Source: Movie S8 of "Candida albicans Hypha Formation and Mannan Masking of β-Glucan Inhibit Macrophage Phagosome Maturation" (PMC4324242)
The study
The authors use live-cell imaging of mouse macrophages that engulf the fungus Candida albicans, and test how fungal viability, shape and cell wall composition affect what happens to the phagosome after uptake.

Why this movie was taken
It is part of a set comparing macrophage actin around different C. albicans strains. RAW264.7 mouse macrophages were transfected with LifeAct (an actin-binding peptide fused to GFP; green reports polymerised actin; not every macrophage need express it). They were mixed with live cells of the Δefg1 mutant, a non-filamentous, yeast-locked strain, which carries no stated label here. Judging from the frames, the panels are green fluorescence (top left), transmitted light/DIC (top right) and their merge (bottom left); bottom right is empty. The film covers 32 min. For the companion movies, stacks of 55 planes were taken every 50 s after 2 h of co-incubation; this is not stated separately for this one. No clock or scale bar is visible in the frames checked.

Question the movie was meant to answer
Where and when, if at all, does polymerised actin appear in macrophages relative to these yeast cells?

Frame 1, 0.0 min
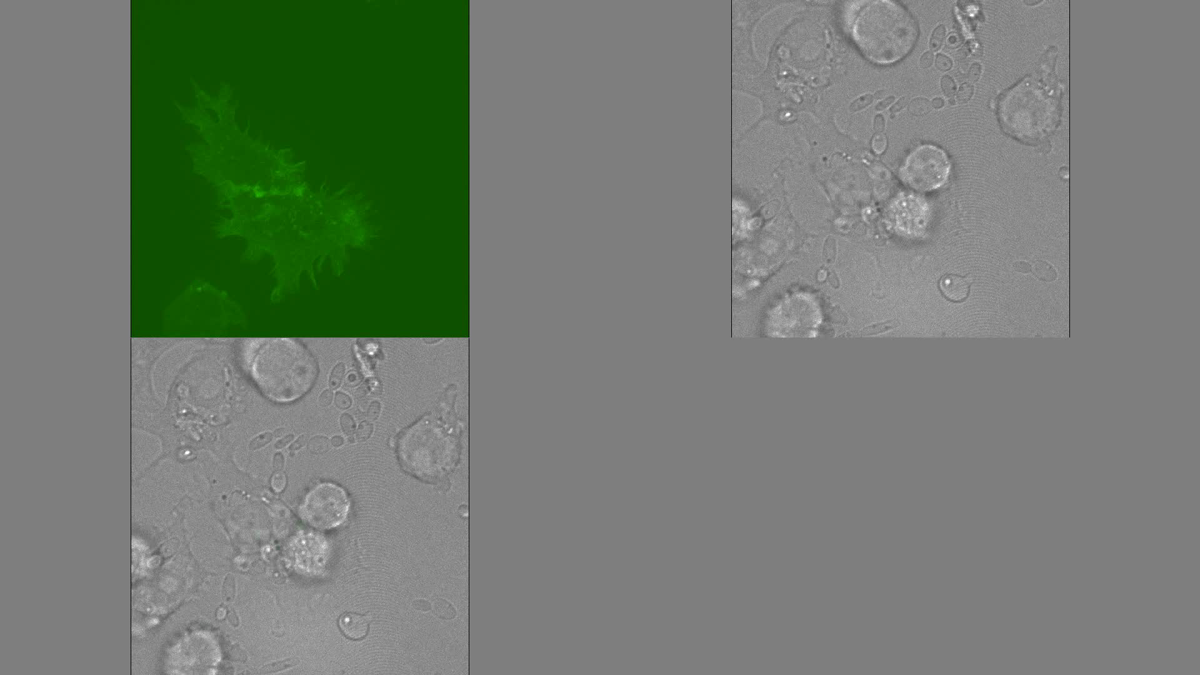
Mouse macrophages here share a dish with *Candida albicans* yeast that, lacking Efg1, cannot readily form hyphae and so remain compact prey. Macrophages normally recognise the fungal wall through receptors such as Dectin-1. Arp2/3-driven actin then pushes a membrane cup around the yeast, and in most phagocytes that coat disassembles soon after the phagosome seals. LifeAct-GFP reports polymerised actin, so the film can test whether actin gathers at uptake, persists, or returns around yeast already inside.

At the start, two adjoining, well-spread macrophages express the reporter strongly and a third weakly; other macrophages in transmitted light show no clear signal. The spread pair carry spiky edges, consistent with filopodia or retraction fibres anchoring the cells. Their strongest actin lies in a band where they meet, probably cortical actin or ruffles at the contact, though a yeast-associated structure there cannot be excluded. Small puncta in the lower cell could be podosomes or the bases of dorsal protrusions.

Ovoid yeast, several joined as mother and bud, lie in short chains and clusters, many apparently outside macrophages. I see no closed, yeast-sized actin ring, so no actin-coated phagosome is evident yet. The merge barely shows LifeAct, so matching actin to individual yeast requires comparing panels.

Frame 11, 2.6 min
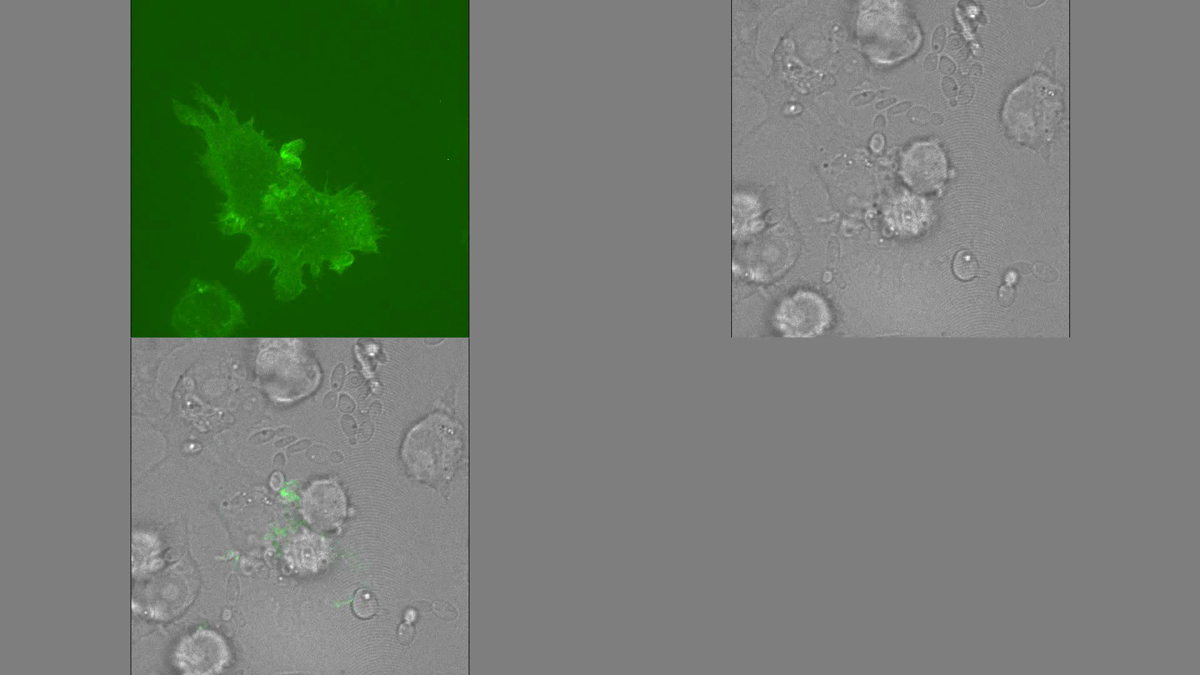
The macrophages are remodelling their surface actin in brief, local bursts, without yet showing an actin coat around a yeast. The band where the two strong expressers meet breaks up within about half a minute, which favours ruffling there over a stable cortical junction. Actin then flares at the outer end of the lower cell, condenses into a bright knot by 1.8 min and has dispersed by 2.1 min. No yeast is evident at that spot, so this is probably a ruffle folding back as Rac-driven Arp2/3 assembly gives way to disassembly, though an incomplete macropinocytic cup would look similar.

By 2.6 min a curled, actin-rich fold projects from the upper cell, and the merge places it beside an ovoid yeast. It could be probing that yeast or starting a cup, but it does not encircle it. All three expressing cells look brighter together, so a display or exposure change is likelier than cell-wide polymerisation.

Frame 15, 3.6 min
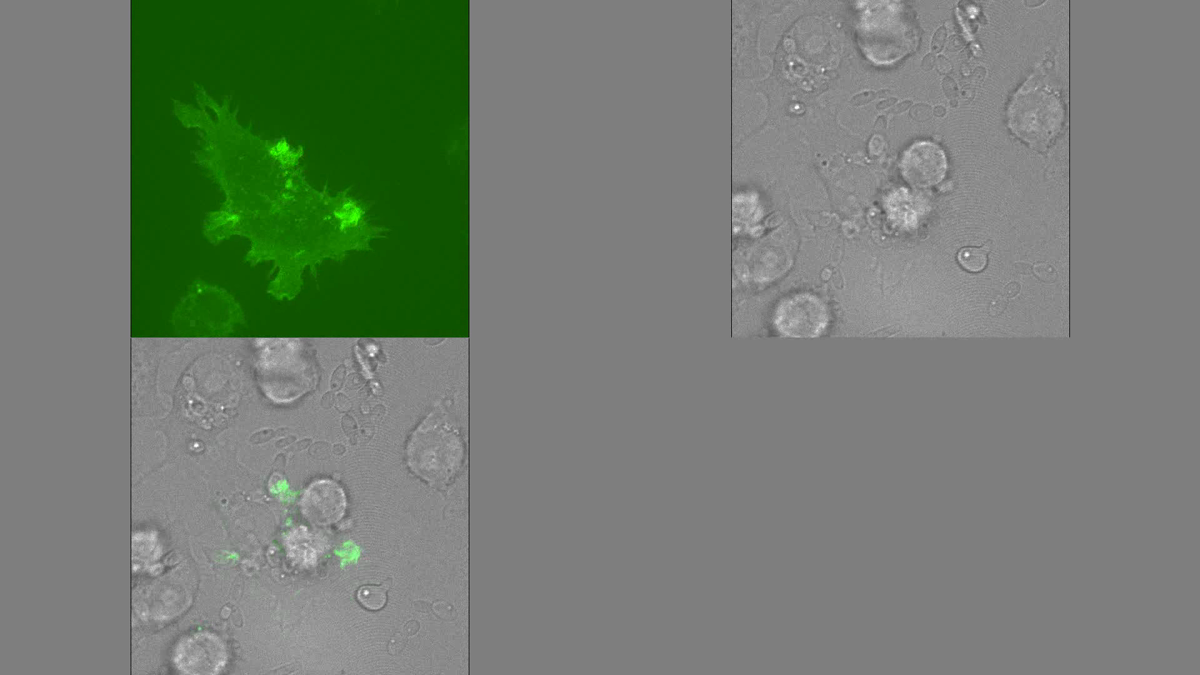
The macrophages are concentrating polymerised actin into a few strong foci, one of which now overlaps a yeast. The curled fold of the upper cell breaks into a ragged cluster by 3.1 min and becomes a bright clump by 3.6 min, covering the near end of the ovoid yeast in the merge. This strengthens the case for contact or an early cup, but the clump is irregular and leaves the far side bare, and a ruffle at another height could overlap it too.

On the outer side of the lower cell, a second focus appears by 3.1 min and grows brighter by 3.6 min with no clear yeast inside it. The same burst machinery, probably Rac and Arp2/3, therefore seems to run without a target. Meanwhile, the small actin fold beside the round yeast nearby fades and that yeast shifts slightly away, so no uptake follows. A budding pair farther out leaves the plane or field, apparently without engulfment.

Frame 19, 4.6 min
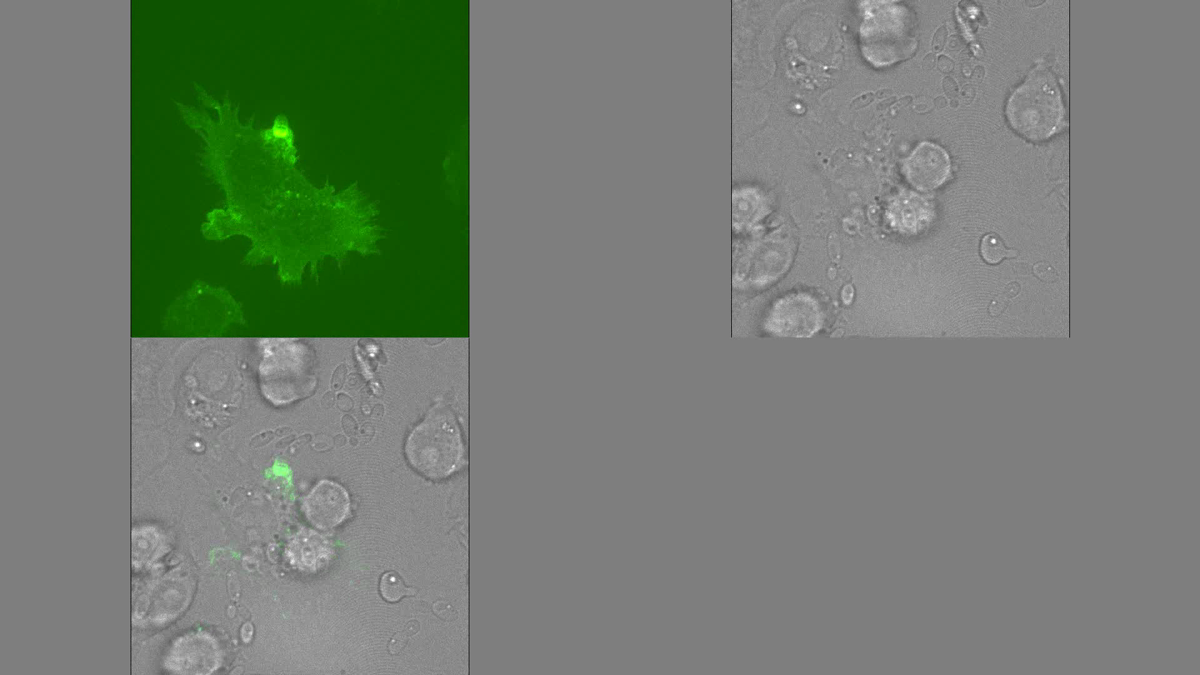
The upper macrophage now appears to be engulfing the ovoid yeast. Its actin clump becomes a yeast-sized cup by 4.1 min, forming an arch over the far end left bare at 3.6 min, so the earlier clump was probably the start of this cup. By 4.6 min actin is concentrated in a band at that far end, with a small cap beyond it and ragged actin toward the cell body. This fits Arp2/3 assembly advancing with the rim while actin breaks down behind it. The yeast seems to have an attached neighbour beyond the cup, so the band may lie at the mother-bud junction, with the cap starting over the next cell. Sealing is not shown.

The lower cell's target-free focus breaks into puncta by 4.1 min and is largely gone by 4.6 min, as expected of a ruffle, and its lower lobe shrinks. A thin, curled fold on its inner side opens and then partly collapses, with no clear yeast inside. Sustained actin is thus seen only where a yeast is held.

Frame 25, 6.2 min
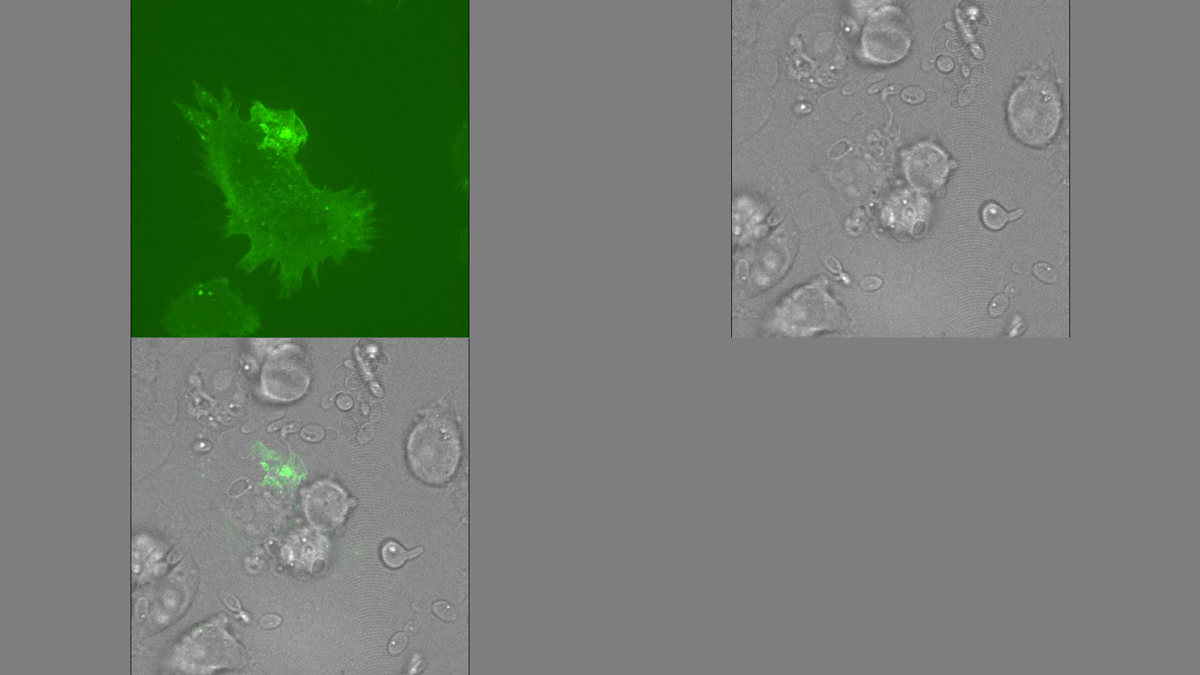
The upper macrophage has probably taken in the ovoid yeast with its attached neighbour, and its actin is passing from cup to surface ruffles. Neither cell of the pair can be seen outside the macrophage from 4.6 min, while yeast of the chain just beyond stay in view. The dense band at the far end is gone by 5.2 min, replaced by a rounded tangle that opens into a basket of strands by 5.7 min and spreads into a ragged sheet by 6.2 min. Arp2/3 assembly is probably continuing in folds of the rim as the band disassembles. At 6.2 min a rounded, yeast-like outline lies at the base of the basket, less than one yeast length from where the ovoid cell stood; it could be that yeast or a vesicle, and sealing is not resolved. An oval outline deeper in the cell body has no LifeAct coat. It was already faintly visible, with the same bright granules, before this cup formed, so it is an older inclusion and not this prey.

The lower cell's inner fold contracts to a knot by 5.2 min and vanishes by 6.2 min, like the earlier target-free ruffles. The weak expresser flattens and spreads by 5.7 min without a comparable actin burst.

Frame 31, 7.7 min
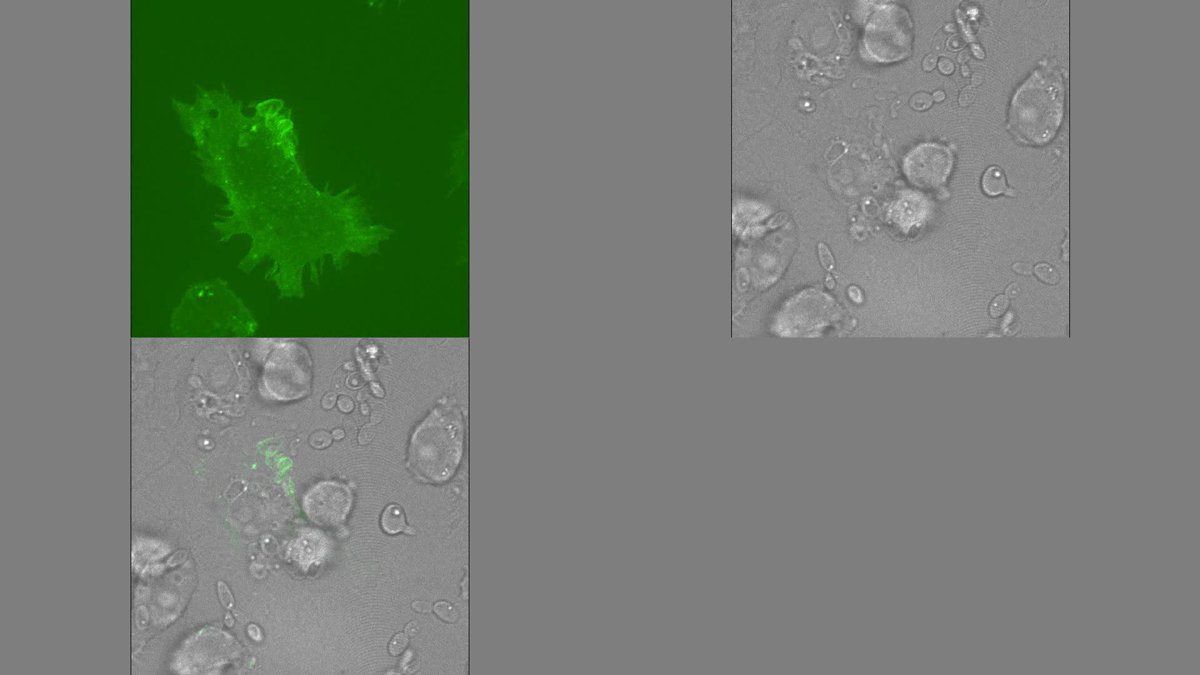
The upper macrophage's actin has moved into mobile surface folds, leaving no distinct coat at the site where the yeast pair probably went in. The ragged sheet curls into a loop by 6.7 min, loosens by 7.2 min, and by 7.7 min leaves a thin arched fold at the tip with smaller folds along the outer margin. Arp2/3 is probably still building new folds as older ones disassemble. No fold clearly encloses a yeast, and free budding yeast nearby still shift position, so they are not held. The rounded outline at the base of the former basket stays there by 7.5 min without an actin rim, as expected if the coat is lost soon after closure, though a vesicle would look similar.

The same cell's other corner fills out from spikes into a broader sheet, leaving a small LifeAct-poor hole by 7.2 min. It lies close to a round, refractile body but has no bright rim, so it could be a yeast displacing cytoplasm or simply a gap in the sheet.

The oval outline in the cell body stays put while loose yeast drift, which strengthens the case that it is internalised, and it still lacks an actin coat. The lower cell pushes out its outer lobe without a strong actin burst.

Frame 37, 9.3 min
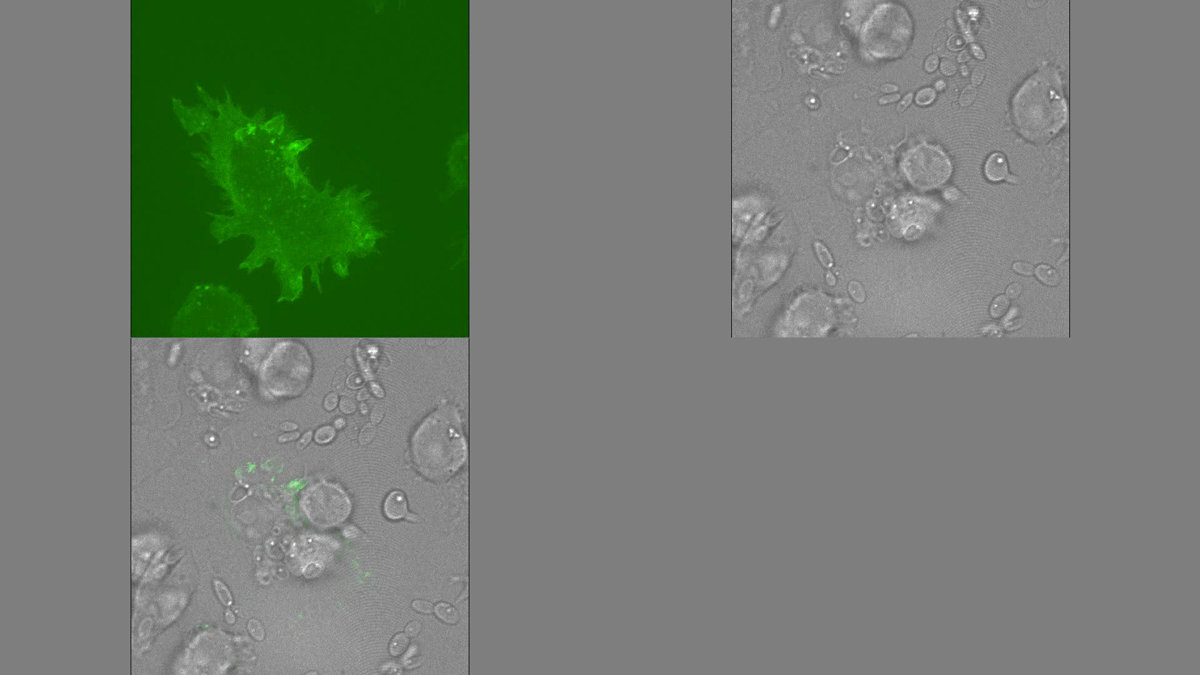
The upper macrophage is pulling its ruffling front back toward the cell body, and its actin meshwork is breaking into separate foci. The arched fold collapses into a ragged mass by 8.3 min, shortens by 8.8 min, and by 9.3 min leaves spiky remnants. Disassembly is probably outpacing Arp2/3 assembly here, with myosin perhaps helping retraction. The brightest surviving focus abuts a rounded, unlabelled macrophage, so contact between cells could sustain it without a yeast. The adjacent corner narrows around its LifeAct-poor hole, which persists without an actin rim and lies beside the refractile round body, not over it. A gap in the sheet is therefore likelier than a yeast.

The retreating foci now lie near the oval, yeast-like outline without encircling it. A drifting budding yeast meanwhile arrives beside a loose pair, away from labelled actin.

The lower margin becomes more finger-like as its outer lobe shortens and rounds. I called these two cells earlier, but with no clear boundary between them they could be one.

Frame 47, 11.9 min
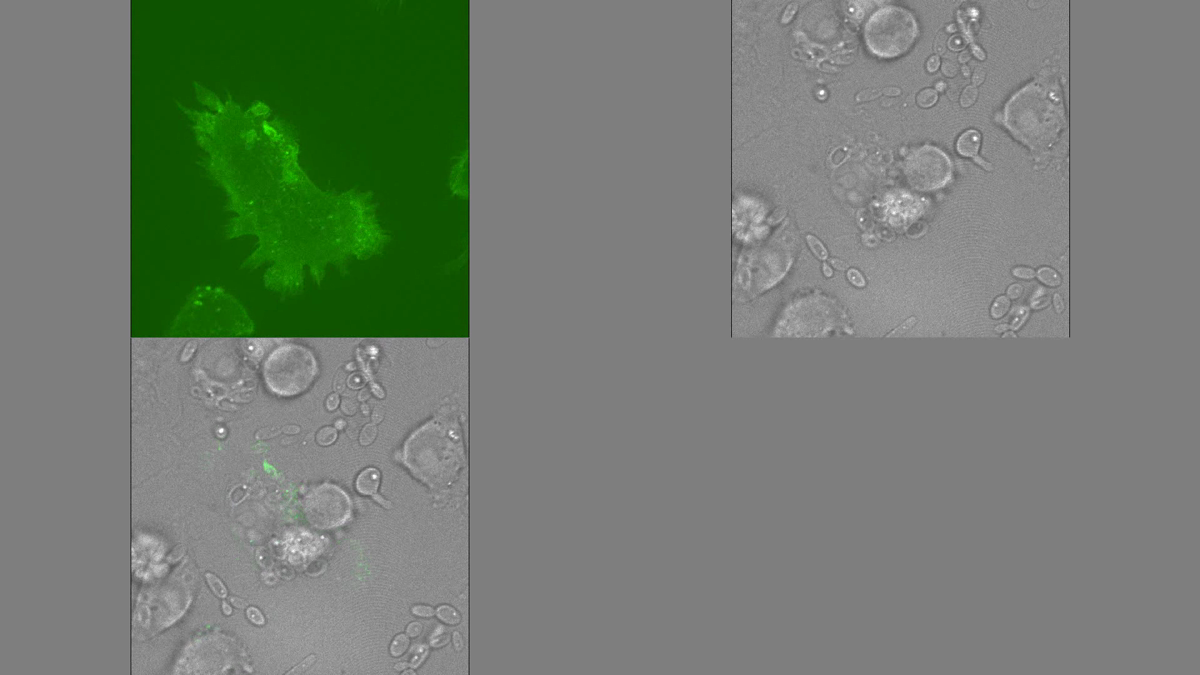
The labelled macrophage has restarted membrane ruffling, now along the flank facing the rounded, unlabelled macrophage. Its scattered foci shift to that side by 9.8 min, and a small bright cup forms close to the contact at 10.6 min. By 11.1-11.4 min the cup has given way to curled, hollow folds, and by 11.9 min the brightest actin is a short streak at the shoulder, away from the contact. Contact may bias where Arp2/3 assembles actin, but it does not hold a stable focus as I suggested. Transmitted light shows a thin curved fold here but no clear yeast inside, so macropinocytic-type ruffling fits better than phagocytosis.

The oval, yeast-like outline keeps its place in the cell body and still gains no LifeAct coat.

The unlabelled macrophage becomes pointed toward a tailed, probably fungal body that has drifted closer; its actin cannot be judged. The weak expresser gains peripheral puncta, perhaps small ruffles or podosomes, with no yeast evident there.

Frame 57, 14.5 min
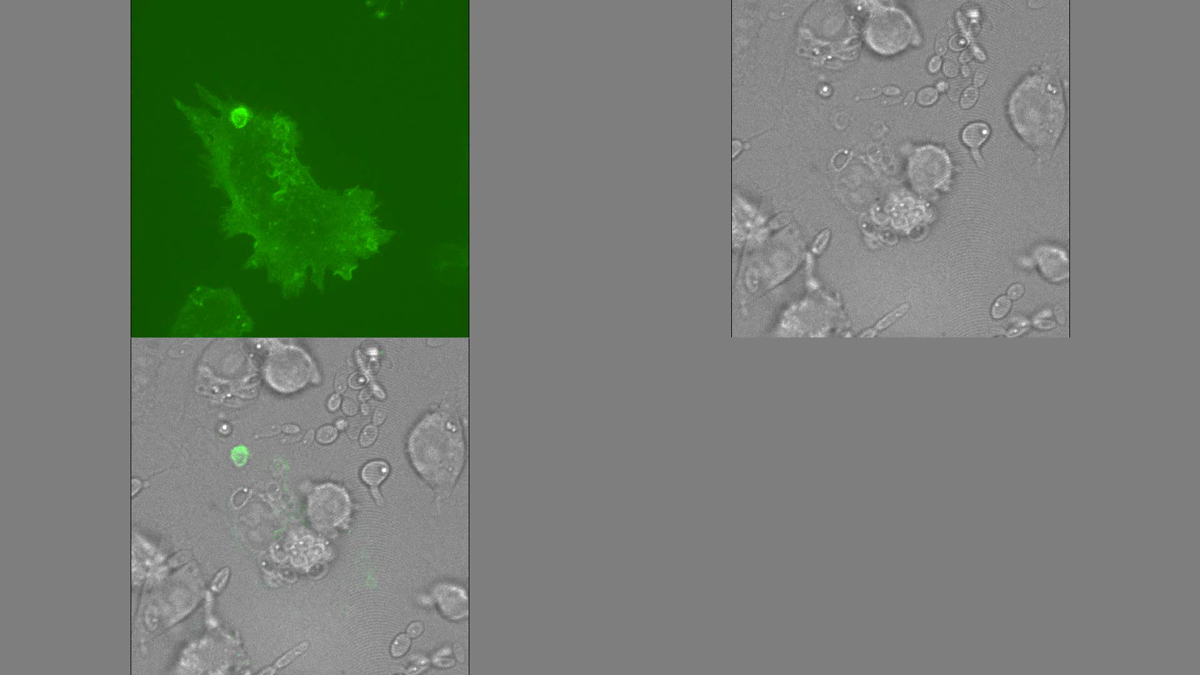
The labelled macrophage has built its most complete actin ring so far, but probably around fluid instead of a yeast. A thin, hollow loop rises at its tip by 13.7 min, and by 14.5 min it has tightened into a compact, bright shell about the size of a yeast. Transmitted light shows only a faint curved outline there, without a distinct yeast wall. This fits a circular ruffle closing into a macropinocytic cup, though closure is not shown. A neighbouring fold flares at 13.9 min and loosens by 14.5 min, and the oval outline stays uncoated.

A separate, very dim LifeAct cell at the edge of view meanwhile starts engulfing a budding yeast. Its thin process reaches the mother cell by about 12 min, a faint sheet overlies the mother by 13.2 min, and from 13.7 min the macrophage's rounded body covers it, leaving the bud projecting. No bright cup accompanies this step, perhaps because the cell expresses so little reporter.

A yeast chain, whose other end rests on a neighbouring unlabelled macrophage, swings against the weak expresser by 13.9 min and stays there to 14.5 min without LifeAct enrichment at the contact.

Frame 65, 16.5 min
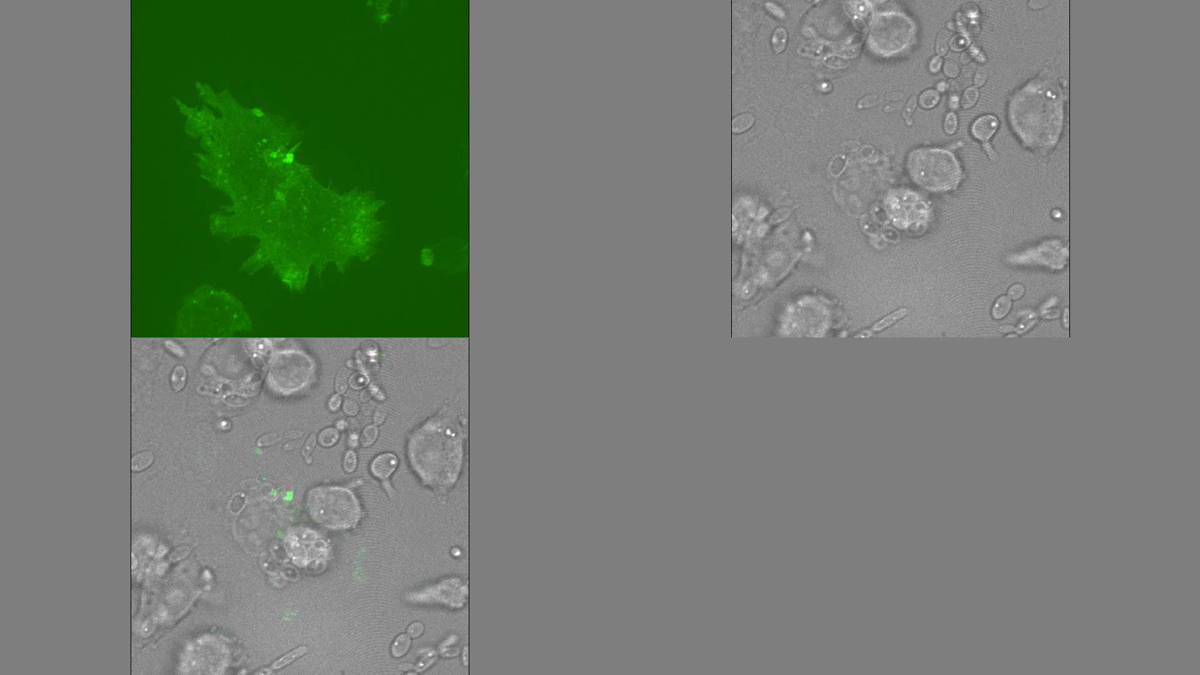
The separate dim macrophage concentrates actin where the bud projects from it, the first strong LifeAct structure here tied to a particular yeast. A patch appears by 15.2 min at the junction between its rounded body, which covers the mother cell, and the projecting bud. By 15.5-16.3 min it forms two parallel bars, as a ring seen from the side would, and it persists at 16.5 min as the macrophage tapers. It is probably a collar at or near the mother-bud neck, marking a phagocytic cup that has stopped there. In Dictyostelium, cups on budded yeast also stall at the neck with strong actin around it (PMC3022777). The wall beneath the collar is not resolved.

The labelled macrophage keeps cycling actin rapidly, which supports a circular ruffle over a durable phagosome coat. The bright shell at its tip is gone by 15.2 min, whether closed or collapsed. The shoulder fold rounds into a small ring, shrinks by 15.5 min and breaks up, and by 16.5 min actin has condensed into a spiky knot beside the rounded, unlabelled macrophage. From 16.3 min a small marginal focus meets the end of a yeast chain without forming a cup. The oval outline remains uncoated.

The chain beside the weak expresser no longer bridges to it, so that contact was not stable.

